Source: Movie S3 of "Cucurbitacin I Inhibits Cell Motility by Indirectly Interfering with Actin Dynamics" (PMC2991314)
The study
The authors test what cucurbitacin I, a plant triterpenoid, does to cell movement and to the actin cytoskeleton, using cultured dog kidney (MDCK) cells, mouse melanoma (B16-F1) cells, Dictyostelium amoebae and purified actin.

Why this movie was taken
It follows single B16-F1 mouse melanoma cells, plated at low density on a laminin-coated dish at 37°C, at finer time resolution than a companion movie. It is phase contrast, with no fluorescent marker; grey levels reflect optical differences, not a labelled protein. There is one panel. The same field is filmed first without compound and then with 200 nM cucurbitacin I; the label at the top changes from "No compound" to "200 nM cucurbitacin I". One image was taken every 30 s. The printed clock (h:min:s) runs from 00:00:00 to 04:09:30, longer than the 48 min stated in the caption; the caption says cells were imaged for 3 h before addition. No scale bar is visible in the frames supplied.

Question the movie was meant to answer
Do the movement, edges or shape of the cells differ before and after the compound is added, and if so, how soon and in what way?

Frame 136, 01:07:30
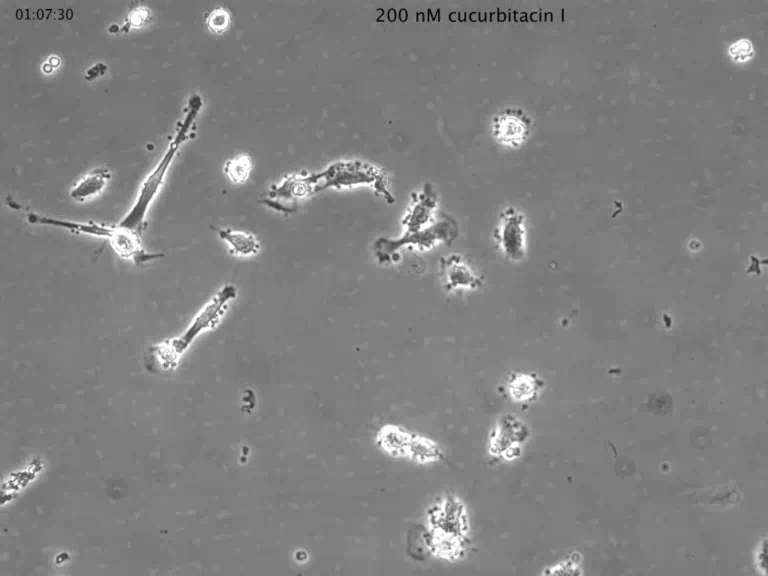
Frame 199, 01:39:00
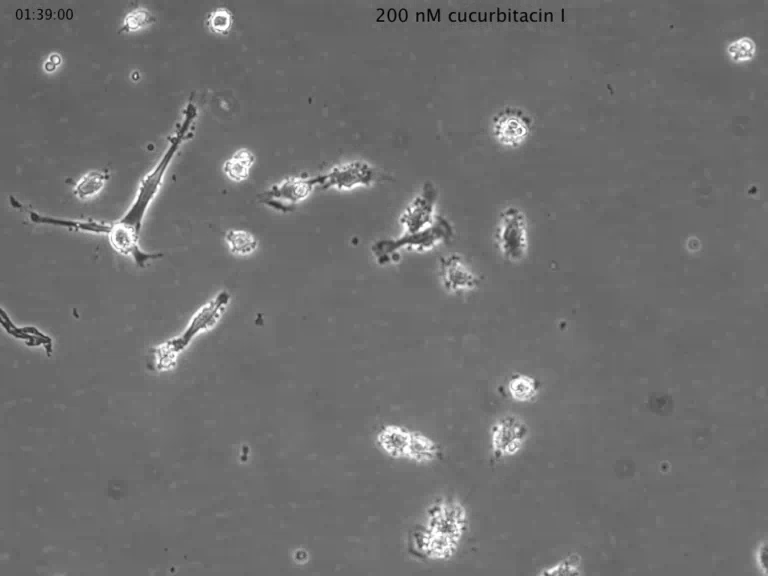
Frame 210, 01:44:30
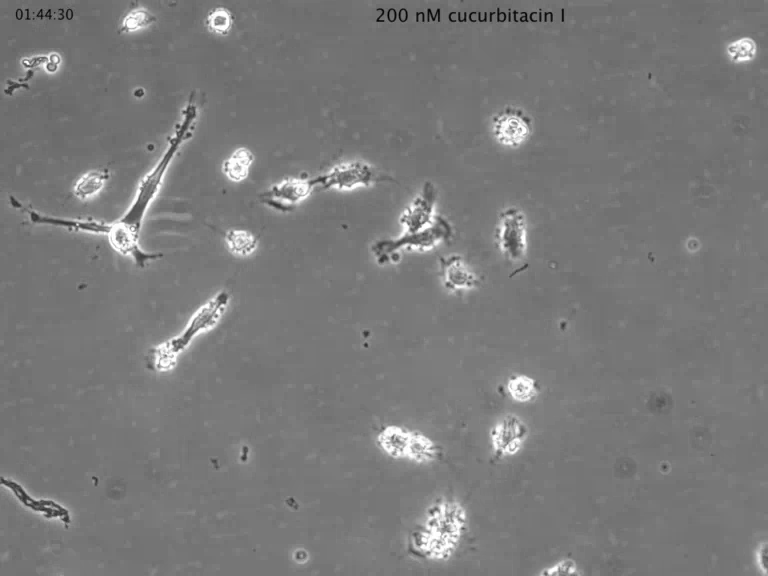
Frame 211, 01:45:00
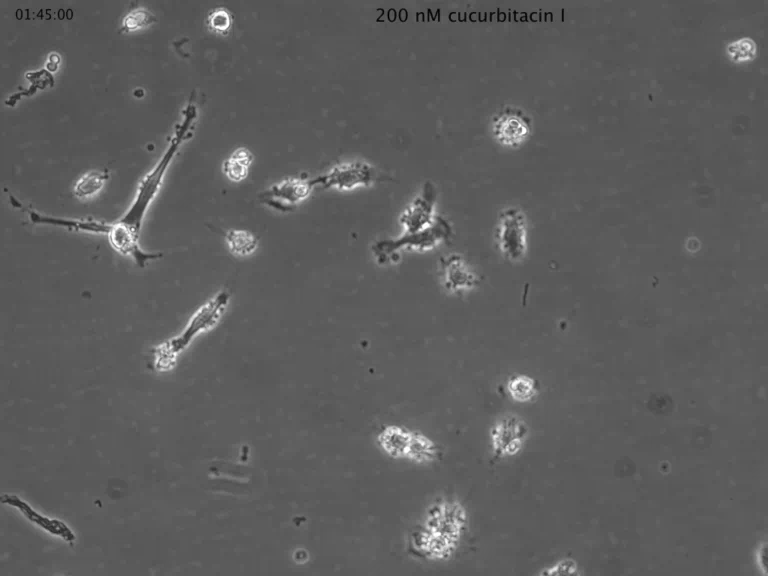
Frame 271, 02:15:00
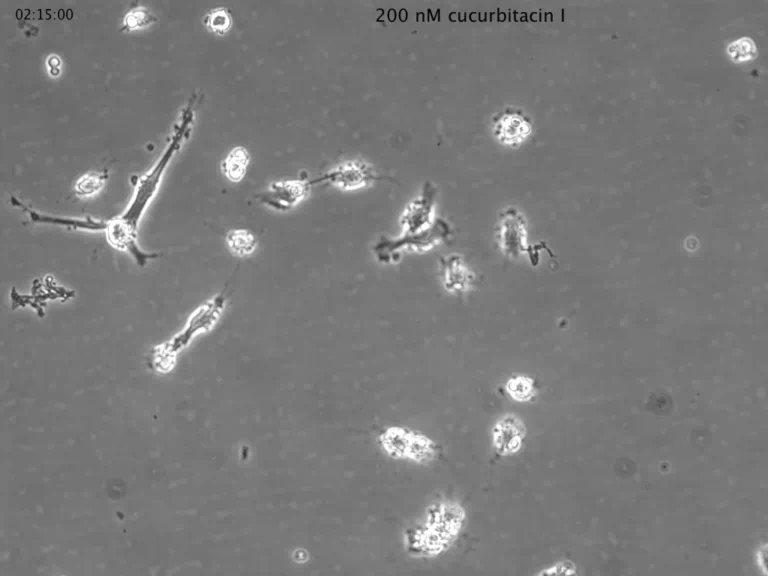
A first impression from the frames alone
Three-armed junction relaxes from a T toward an equal-angle Y while protrusion is blocked. Around frame 115 the lower-right strand lies almost in line with the left arm, and the tallest process leaves to one side. The rounded body then creeps toward the base of the tallest process while the arm tips stay nearly fixed. By frame 500 the three arms look roughly equally spaced, near 120 degrees each by eye from the contact sheets. A body held only by three arms pulling with similar, nearly length-independent force would settle this way. Inference: the fan-less displacement in the notes is relaxation to a force balance, not crawling. This predicts both its direction and its slowing, and the arms would act as natural tension gauges.

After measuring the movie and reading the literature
Arms even out, but balanced pull is unsupported
In one pair of drug-stopped melanoma cells, a rounded cell creeps about 30 pixels while the strands around it come to look evenly spaced, but the strands belong to two crossing cells and the motion neither slows nor stops at an equal-pull balance point; what drives it was not tested.

The tests that would settle the cause (myosin inhibition, cutting an arm, force measurement) cannot be run on this movie, and those that could be run mostly go against the proposed balance of equal pulls.

The change in shape is real in the one junction present. The rounded body moves about 31 pixels between frames 130 and 495 while the three best fixed marks hold still, and the angles go from about 100/162-183/77-98 to 131/115/114 degrees.

The anatomy differs from the first reading. Before the drug, two elongated cells cross in an X; the tall strand has its own nucleus-like swelling (inferred without a nuclear label). At frame 115 a fourth arm is still present and is absorbed by about frame 127. The lower-right strand switches from a thin filament to a foot uncovered by the moving body, so part of the change from T to Y reflects which strand is measured.

Equal pull predicts slowing; speed is irregular and about 15 pixels per hour at the end. It predicts rest at balance; measured to the foot, distance falls to 5.7 pixels at frame 350 and is 9.3 at 495. It predicts motion up and right, but until frame 420 the body goes up and left, a median 50-54 degrees off; the jitter ranges are wide and two of three reach zero or below, so this disfavours rather than excludes it. In its favour, outermost fibre ends give 119/122/119 degrees at frame 495, with the balance point on the body, and predict the last direction to 13 degrees.

An ordinary reading is that two attached cells retract and round with unequal pulls and changing anchors. Direction until frame 420 resembles a combined tall and left pull, but that match was found after the fact. I tested whether the tall neighbour drags the body: its end's withdrawal by eye does not follow body speed (rho 0.07, eight windows), and in three attached pairs two close up while one rounded body moves away. Dragging therefore remains a possibility for this pair only, not a shown cause. Automated tracking of the tall cell understated slow motion and does not confirm its by-eye withdrawal.

In another drug's movie, one many-armed rounded cell stalls without even spacing, weak evidence against a rule.

The paper reports slow retraction and rounding; Figure 4 shows other cells to 10 minutes and Figure 7 shows actin aggregates at 4 hours. Junction force balance is established in axon zippers and cell sheets. What remains is one pair's geometry, with its cause untested.

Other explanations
(a) Equal, length-independent three-arm tension (the proposal). For: angles become more equal; with outermost fibre ends frame 495 is 119/122/119 and the balance point (118,212) lies at the body (118,213); in the last window that tip choice predicts direction well (median error 13 deg). Against: in frames 130-420 the median direction error is 50-54 deg for three tip choices, though the 5-95% ranges are -5..72, 16..60 and 0..65, so it is disfavoured rather than excluded; late-window errors for the other two choices are too wide to decide; speed does not slow; left arm is bent 11-12 deg near the body from frame 400 (noisy trace that failed at frame 160); strands belong to two cells. 0.1.
(b) Spring-like arms: predicts 91, 87, 81, 75, 72 deg; observed 105, 130, 109, 113, 69; only the last fits. 0.07.
(c) Release of the fourth arm, then viscous relaxation: fits the fastest window (105-145), not later re-acceleration. 0.1 as sole cause.
(d) Stage drift: contradicted by three stable marks. 0.02.

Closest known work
Nearest: PMC2991314 (opened, passages): same movie; reports slow retraction and rounding, not junction geometry. PMC5478281 (opened, passages): axon zipper vertices move to equilibria set by tension and adhesion; same force-balance idea, but axons and stable end points. PMC4055627 (opened, passages): infers relative tensions from angles at cell-sheet triple junctions assumed quasi-static; same principle, different system. PMC3972149 (opened, passages): cucurbitacin B, RhoA-dependent actin aggregation in melanoma cells; no tension measurement. PMC5552318 (abstract only): jasplakinolide causes rounding. Left as new: only a description of one pair's geometry over four hours.

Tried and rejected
Stage drift and repeated frames. Three tip choices for the balance point with jitter: the end-state verdict depends on the choice. Spring model. Timing of tall-cell withdrawal against body motion: no relation. Neighbour drag as a rule: 1 of 3 pairs goes the other way. Failed or unused measures: template tracking of tall-cell landmarks updates with whole-pixel rounding and understates slow drift (it puts the upper end at (191,112) where the eye places it at (176,138)), so neither its fixed swelling nor its small withdrawal is used, and the by-eye withdrawal is not independently confirmed by it; control-cell loop crashed; most other-cell tracks in a check locked on background or neighbours, except the dumbbell body agreeing with; left-arm trace at frame 160; reference cell in a check sat on background; one montage row in a check missed its pair.

